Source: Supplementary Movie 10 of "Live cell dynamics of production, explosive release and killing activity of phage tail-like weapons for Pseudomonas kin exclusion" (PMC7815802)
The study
The authors use live-cell microscopy and deletion mutants to study R-tailocins, particles resembling headless phage tails, made by the soil bacterium Pseudomonas protegens CHA0, and what part they play in encounters with closely related strains.

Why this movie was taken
It is one of a set comparing CHA0 variants mixed with P. protegens Pf-5. Here CHA0 is the mutant Δtail2ΔmyoΔsiph ("T1" in the label), whose only remaining intact viral-particle locus is that for tailocin #1. It was treated with mitomycin C (3 µg/mL, 30 min), a DNA-damaging drug used to induce tailocin production, then washed before mixing with untreated Pf-5 on an agarose patch at 22 °C. Pf-5 cells carry mTurquoise2 (shown blue); CHA0 cells are not blue and appear dark. Tailocins are not labelled. Left panel: bright field (phase contrast) with blue overlaid; right panel: blue (CFP) channel alone, same field. White arrows, where present, were added by the authors to point out CHA0 cells. One image every 5 min; the clock shows time post induction, 90 to 565 min. Scale bar 5 µm.

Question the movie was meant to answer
What happens over time to the cells of each strain when Pf-5 shares a field with induced CHA0 able to make only tailocin #1?

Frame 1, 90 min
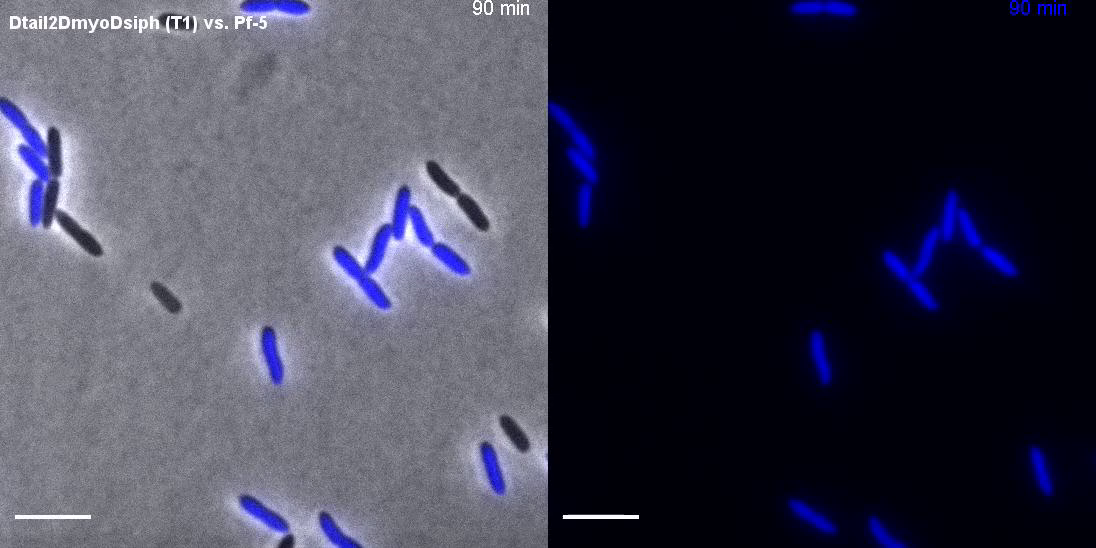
Two closely related strains of *Pseudomonas protegens* share a surface here, one primed to release weapons and the other a potential target. In CHA0, mitomycin C damages DNA; in pseudomonads, such damage activates RecA and relieves repression of tailocin genes. The cell then assembles R-tailocins, each a contractile sheath around a rigid tube, with fibres that recognise surface sugars; for tailocin #1 on Pf-5 these are O-antigens of the lipopolysaccharide (PMC9213528). Having no secretion route, particles get out when holin and endolysin burst the producer, so release costs that cell its life. A particle that binds a susceptible neighbour drives its tube through the envelope and collapses the membrane potential. With only tailocin #1 intact in this CHA0, the experiment asks whether that locus supports producer lysis and whether Pf-5 then dies, or lyses in return.

At 90 min most cells of both strains are still intact. Pf-5 rods retain mTurquoise2 throughout their cytoplasm, so their envelopes are holding, and several lie end to end as recently divided or dividing pairs. Most CHA0 rods are phase-dense, some touching Pf-5, others several micrometres away. One isolated CHA0 cell is paler but whole, so it may simply hold less cytoplasm. A faint grey remnant nearer the top has probably already lost its contents, perhaps by early lysis, though the tailocins themselves cannot be seen.

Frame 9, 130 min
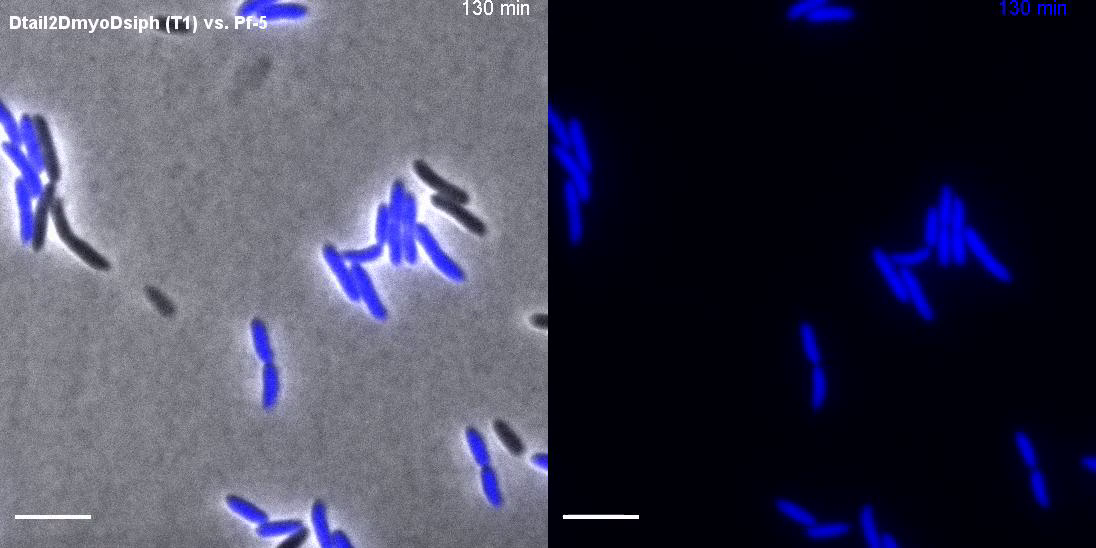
Pf-5 is growing and dividing normally, so no effective tailocin attack is visible yet. The lone Pf-5 rod lengthens, then pinches deeply at midcell by 130 min, as does the one beside CHA0 at lower right. In the central cluster, daughters slide alongside one another as they elongate, a common way for rods on agarose to relieve end-to-end pushing. Pf-5 cells touching CHA0 also keep their mTurquoise2, so their envelopes remain sealed.

CHA0 is responding unevenly. The lowest cell of the left group stretches from about 4 to 6 µm and bends without visibly dividing, and the upper-right pair also lengthens. This fits an SOS response, which in other bacteria blocks septation while growth continues, probably during tailocin assembly. The isolated cell and the lower-right one barely grow.

No CHA0 cell bursts in this interval. The isolated cell keeps its density, outline and length of about 2.7 µm, so it is more likely arrested than lysing. The faint remnant does not change, as expected of a cell that emptied before the movie began.

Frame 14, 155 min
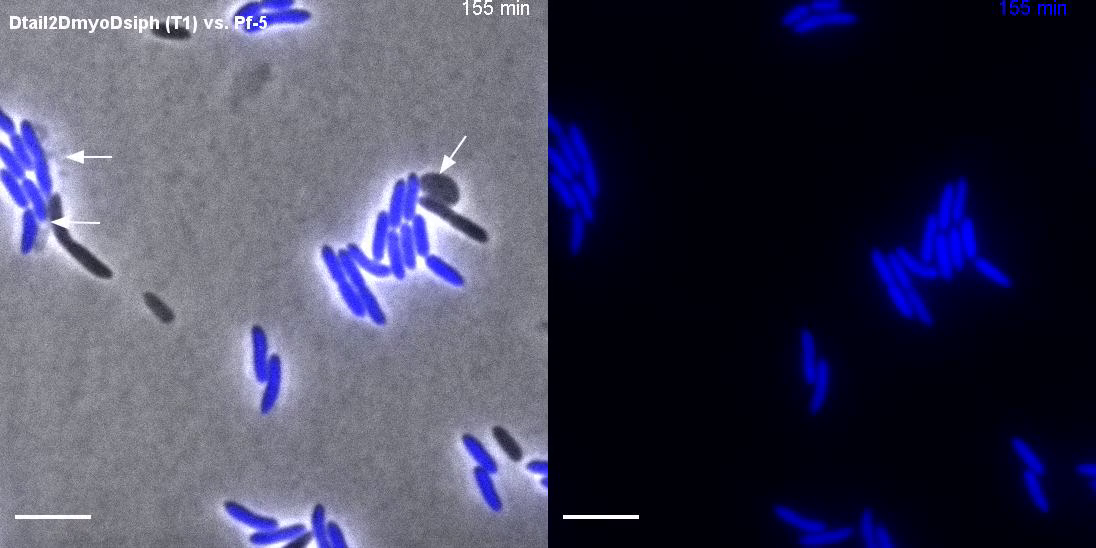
CHA0 now begins to burst. A CHA0 cell cut by the right edge goes first: it is dense at 140 min and only a faint trace by 150, so it probably lysed. The three arrowed cells follow. All are still phase-dense rods at 150 min, but by 155 min the two in the left group have collapsed to faint ghosts, and the upper-right one has become a greyer sphere. That rounding suggests loss of wall integrity: with peptidoglycan cut, probably by endolysin let through by holin, turgor balloons the membrane before it ruptures. In *P. aeruginosa*, rods likewise turn round and then explode through a pyocin-cluster endolysin (PMC4834629). The long preparation and sudden end fit a holin-timed release, and tailocin #1 is probably being freed, though unseen.

Lysis is not uniform: the sphere's partner, the isolated cell and the lower-right cell remain dense rods.

Pf-5 grows through most of the interval, and the elongated rod on the central cluster's right side divides. Pf-5 cells touching the ghosts retain mTurquoise2, but with five minutes or less since the arrowed bursts, this cannot yet show resistance.

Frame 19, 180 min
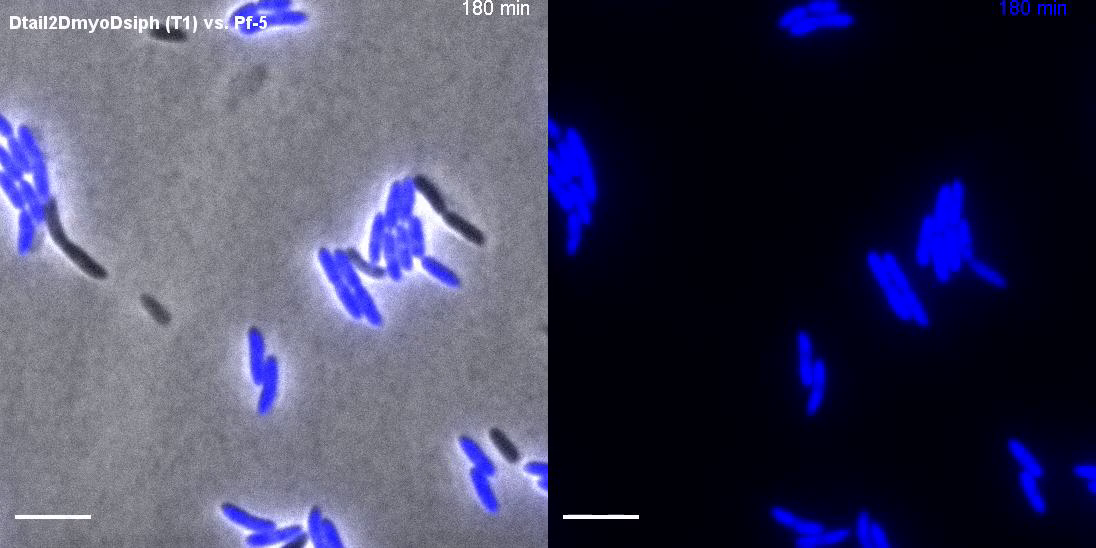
Pf-5's first sign of injury is that it stops growing, almost as soon as CHA0 bursts; leakage comes later. The separate pair below the central cluster, whose outline enlarged by nearly half between 90 and 130 min, enlarges by only about 2% between 155 and 175 min, although the nearest visible ghost lies some 16 µm away. This fits fast-spreading tailocin #1 disabling cells before they leak, although particles and membrane potential are unseen and producers outside the field may contribute.

Leakage begins at 180 min. One curved Pf-5 rod in the central cluster holds mTurquoise2 through 175 min, then loses it by 180, leaving a grey rod. A neighbour on the cluster's lower right also dims. The emptied cell keeps its rod shape, unlike the ballooned CHA0 producer, so its wall is probably largely intact while its membranes no longer hold protein. Pf-5's own lysis genes could contribute.

In the other Pf-5 cells mTurquoise2, level while they grew, now rises by roughly a third. Some synthesis or maturation of the protein probably continues without growth to dilute it.

CHA0's sphere disappears by 160 min, completing its rupture. Its surviving partner pivots, lengthens slightly and pinches at midcell, so division is not blocked in every treated cell.

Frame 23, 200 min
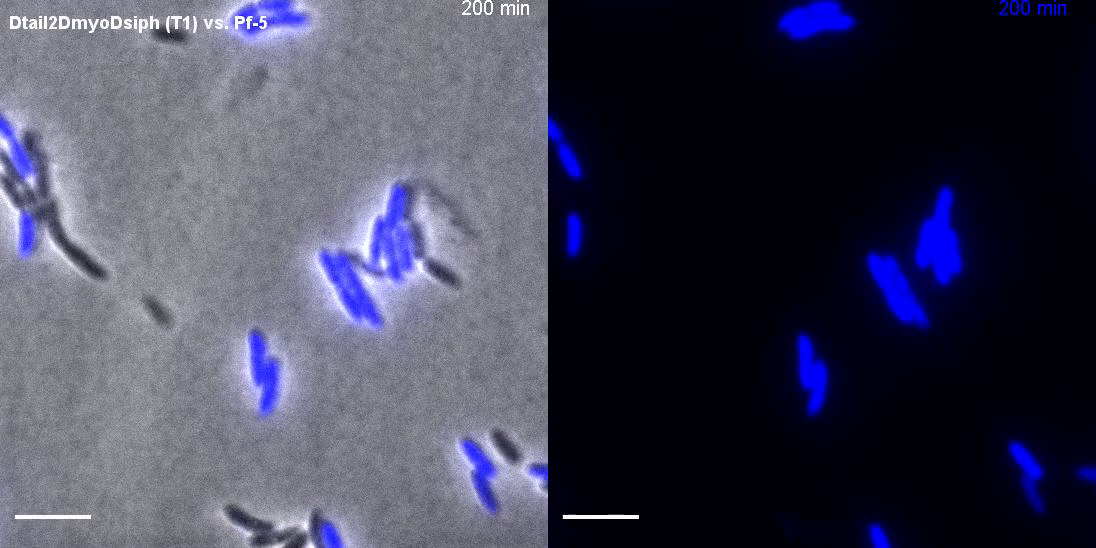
Killing of Pf-5 is now spreading through the population, cell by cell. In the central cluster, the dimming lower-right rod and a flank cell lose mTurquoise2 by 185 min, and an upper cell follows by 190 min. At the bottom, the rod touching CHA0 empties by 185 min, its sister fades gradually until 200, and another empties between 195 and 200. In the left cluster the rod lying against the ghosts goes first, by 190 min, and most of the rest follow by 200. Sisters side by side differ by many minutes, as expected if each cell fails only after its own damaging hit, although unequal tolerance would look similar.

The dead rods stay darker than the background and keep their shape. Their envelopes probably leak soluble protein while the wall holds ribosomes and DNA inside, which favours membrane perforation over wall-degrading lysis.

The CHA0 pair beside the central cluster, intact at 185 min, collapses to ghosts by 190 min, so its division delayed lysis rather than escaping it. Both halves burst within one interval, consistent with shared lysis timing. The first Pf-5 deaths precede this burst, implicating earlier release. Surviving Pf-5 cells still scarcely grow.

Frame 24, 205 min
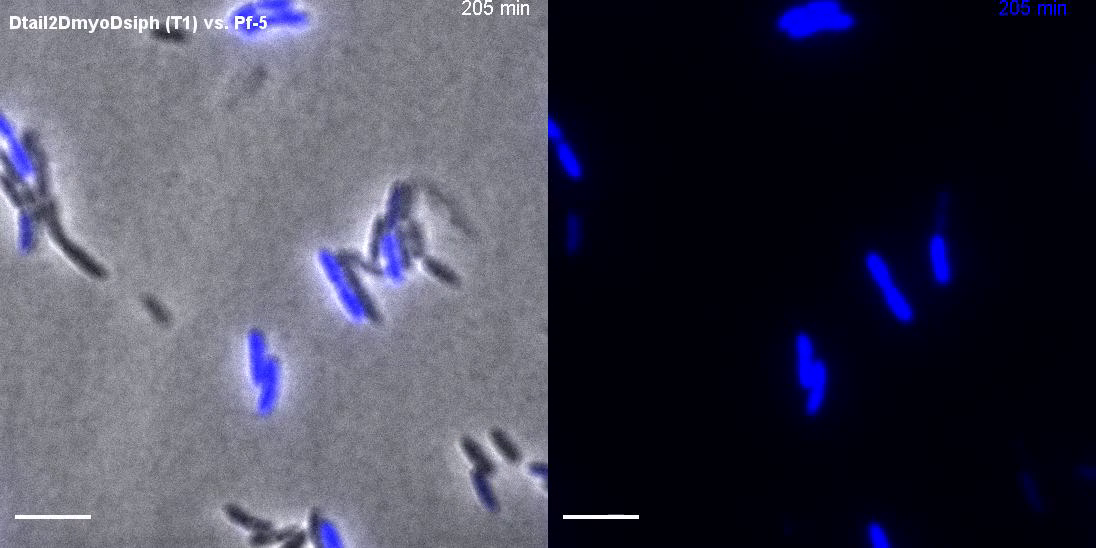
Pf-5 killing accelerates, with several cells failing within five minutes. In the central cluster, most remaining mTurquoise2-filled rods empty between 200 and 205 min, leaving one bright cell in the upper part and a constricted pair in the lower. Cells at the lower right, the right edge and the left group also lose signal. The CHA0 pair's burst near 190 min may have added a local dose, but near-simultaneous failures far from it favour delayed collapse after wider, earlier exposure.

Leakage speed varies. At lower right, the upper rod goes from bright to nearly empty, while its partner, already dim at 200 min, still holds a trace. A tailocin channel readily dissipates ion gradients; losing a folded protein probably needs larger, secondary envelope failure, whose extent could differ between cells. Emptied rods still keep their shape.

The separate two-cell pair below the central cluster and the top cluster stay bright, without visible growth. The remaining dense CHA0 rods do not burst.

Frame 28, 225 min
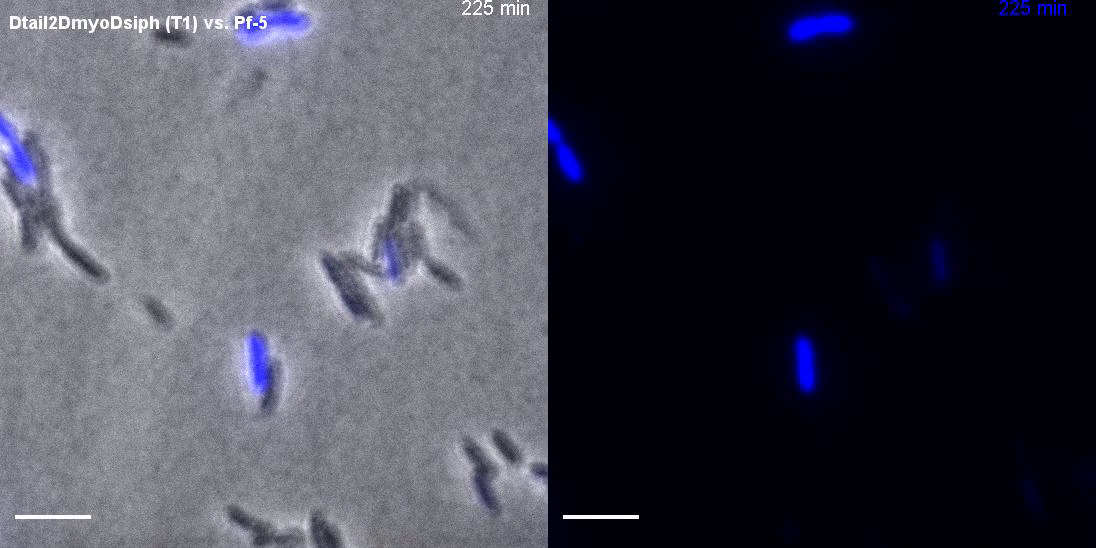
Pf-5 keeps dying after a short lull, including cells that stopped growing long before they leaked. From 205 to 215 min the bright rods hold their mTurquoise2, while the already dim left-group cell drains. Then the last bright rod in the upper central cluster falls to a trace by 220 min. By 225 min the constricted pair, one sister of the separate pair below, the bottom rod and part of the top cluster have also emptied.

No CHA0 burst is visible since 190 min, so these failures probably follow earlier tailocin exposure. Their prior growth arrest fits depolarisation well before protein leakage, though Pf-5's own lysis program cannot be excluded.

The constricted pair's halves fade together, perhaps because their cytoplasm is still joined; in the pair below, one sister empties while the other stays bright, so it is presumably sealed off. The emptied cells remain grey rods rather than ballooning. The few bright survivors still show no clear growth, so retained mTurquoise2 alone does not prove they are healthy.

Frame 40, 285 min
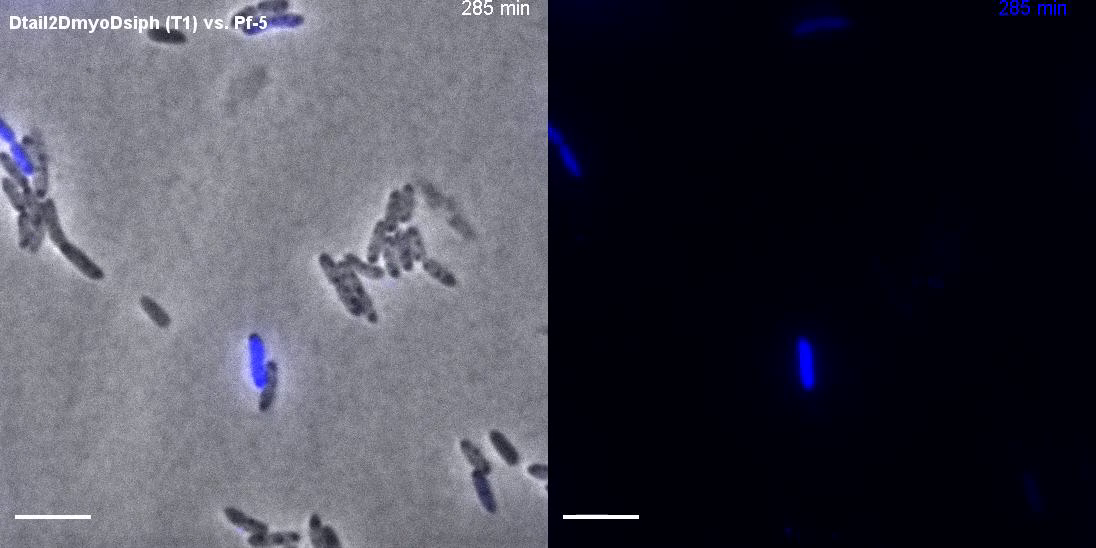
Killing of Pf-5 has slowed to its last few cells, and these leak in steps rather than steadily. The top cluster's bright pair loses about four-fifths of its mTurquoise2 between 235 and 240 min, then holds the rest without further loss. The two end-to-end segments at the left edge fall together to about half between 265 and 275 min, then stay level. The central cluster's faint rod keeps its trace until 270 min and loses it by 275, and the faint lower-right rod has held its trace since 205. One hole that stayed open should drain a cell completely, so a breach probably reseals or leaves some protein trapped. The rod below the central cluster stays bright throughout, so bleaching is an unlikely explanation. It still does not grow, so it is probably sealed but arrested.

Many emptied Pf-5 cells have dark granules and pale gaps inside intact rod outlines. Refocusing by 255 min made this visible, so its onset cannot be timed. The granules are probably condensed nucleoid or aggregated protein left after soluble contents escaped, consistent with a wall that still holds.

No further CHA0 burst is visible. The isolated and lower-right cells remain smooth, non-growing rods, perhaps arrested by DNA damage without reaching lysis.

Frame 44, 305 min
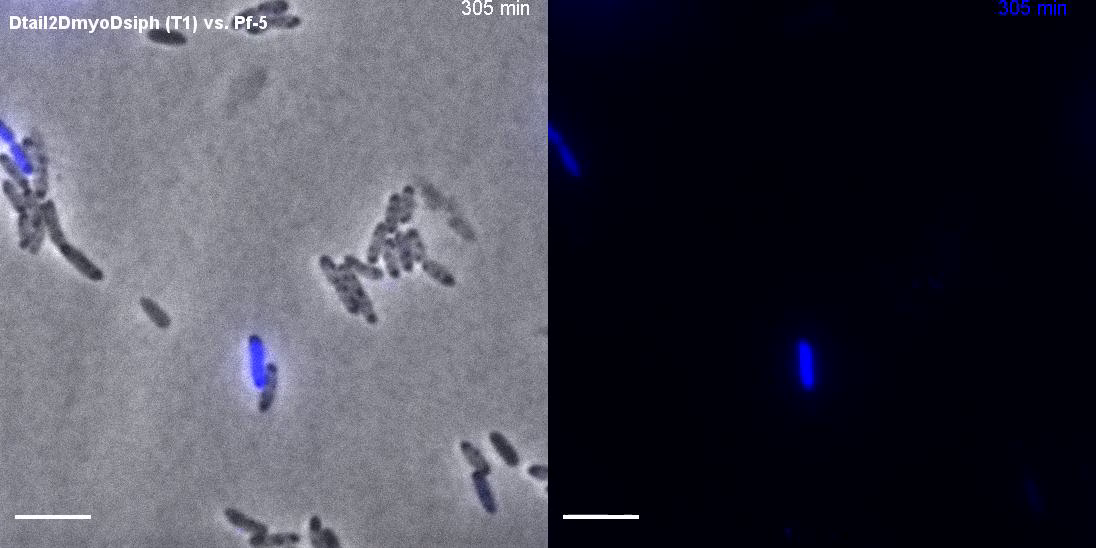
Two joined Pf-5 cells finish leaking, in a second abrupt step. The bent pair in the top cluster that lost most of its mTurquoise2 by 240 min still holds its residue at 290 min, undiminished for 50 minutes, then drops to background by 295 min. A small, constant leak would have drained it gradually, so the first breach probably resealed, or left some protein trapped, until the membrane failed again. Both halves go together each time, which suggests that they still share a cytoplasm. A fresh tailocin hit is possible but unproven. The pair keeps its outline, so its wall still holds.

Elsewhere little changes. The lower-right Pf-5 rod keeps its faint trace, and the left-edge cells and the rod below the central cluster stay fluorescent without visible growth. Dense CHA0 rods neither grow nor burst, so no new visible release accompanies this late failure.

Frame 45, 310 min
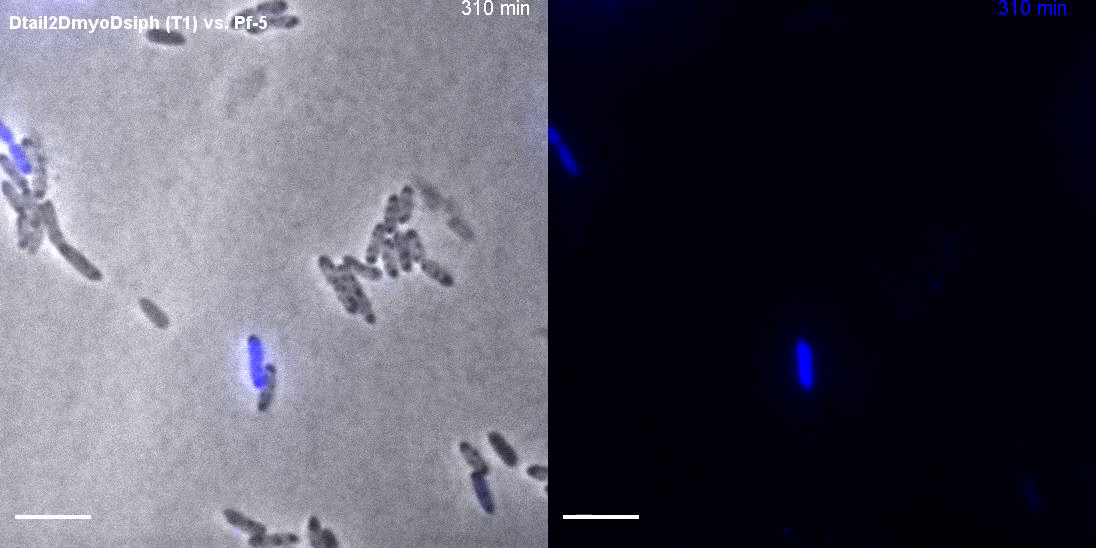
The two strains stay in the same stalled state, with no new CHA0 burst or Pf-5 leakage over these five minutes. The isolated CHA0 rod looks paler, but its surroundings and neighbouring cells brighten too and its outline stays smooth and whole, so this is an illumination or focus change rather than early lysis.

The Pf-5 rod below the central cluster keeps its mTurquoise2 while its emptied sister, still touching it, stays a granular rod. Its membrane therefore still holds protein about 85 to 90 minutes after the sister failed, yet it does not visibly lengthen. It may be depolarised but unbroken, or only slightly hit and slow to recover; renewed growth would favour the second. The left-edge cells and the faint lower-right rod also hold their signal, suggesting that most of the damage from the earlier release has already played out.

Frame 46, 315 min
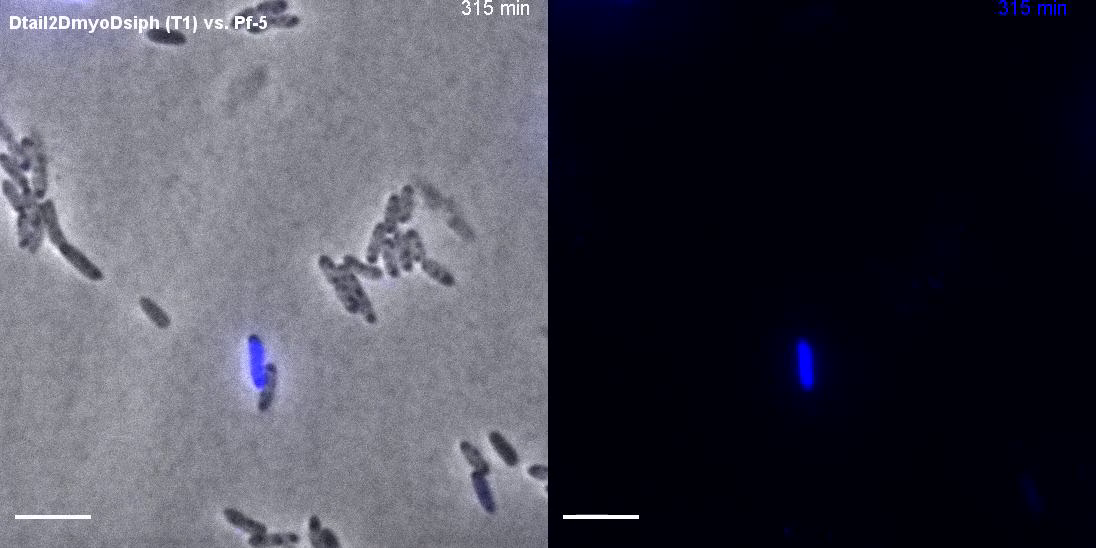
The left-edge Pf-5 cells now fail, so my suggestion at 310 min that most of the damage had played out was premature. Both fluorescent segments there, joined end to end, lose nearly all their mTurquoise2 within five minutes, leaving grey rods with a dark spot near one pole. The rod below the central cluster stays bright, so this is protein escaping from those cells, not a dimmer image. Their simultaneous emptying, like their earlier simultaneous drop, suggests that they still shared a cytoplasm, as in an unfinished division.

These cells had lost about half their signal by 275 min, held the rest level for 35 minutes, then emptied. This repeats the two-step loss of the top pair and again fits an early, limited breach followed by a larger membrane failure, probably as de-energised cells lose the ability to maintain their envelope. No CHA0 cell bursts in this interval, so a fresh local release is unlikely, though lingering tailocins or Pf-5's own lysis functions could contribute.

The isolated CHA0 rod is dark and whole again, confirming that its paleness at 310 min was not lysis.

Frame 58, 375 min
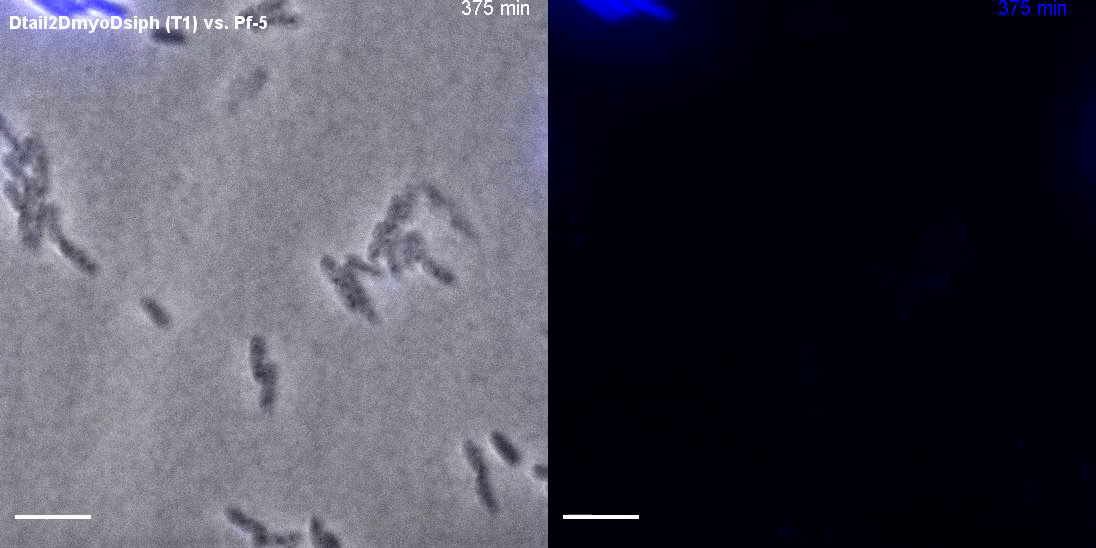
The last fluorescent Pf-5 cells in the interior have now failed, one CHA0 rod has quietly failed too, and a Pf-5 group beyond the upper-left edge is apparently growing. The rod below the central cluster loses its mTurquoise2 between 315 and 325 min but keeps its shape, so it was not recovering, as I had allowed at 310 min. The faint lower-right rod, steady for over two hours, drains between 335 and 340 min. Both go without a visible CHA0 burst, again fitting delayed envelope failure after earlier injury.

The curved CHA0 rod of the left group, smooth and dense until 355 min, turns granular with pale gaps by 360 and loses phase density, while the isolated and lower-right CHA0 rods stay smooth. It keeps its outline and leaves no ghost, so this is not the earlier kind of burst. CHA0 resists its own tailocins (PMC9213528), so a late membrane failure in a DNA-damaged cell is likelier, and any tailocin release is unproven.

From 320 min, bright rods push in at the upper-left edge while the dead cells largely stay put, so growth, not drift, probably brings them. The agarose therefore still supports Pf-5, making general starvation a poor explanation for the arrest. These cells may have been beyond the effective dose or may be less susceptible. Tailocins carry no genome and cannot multiply in victims, so without further producer lysis, uptake and dilution leave room for survivors.

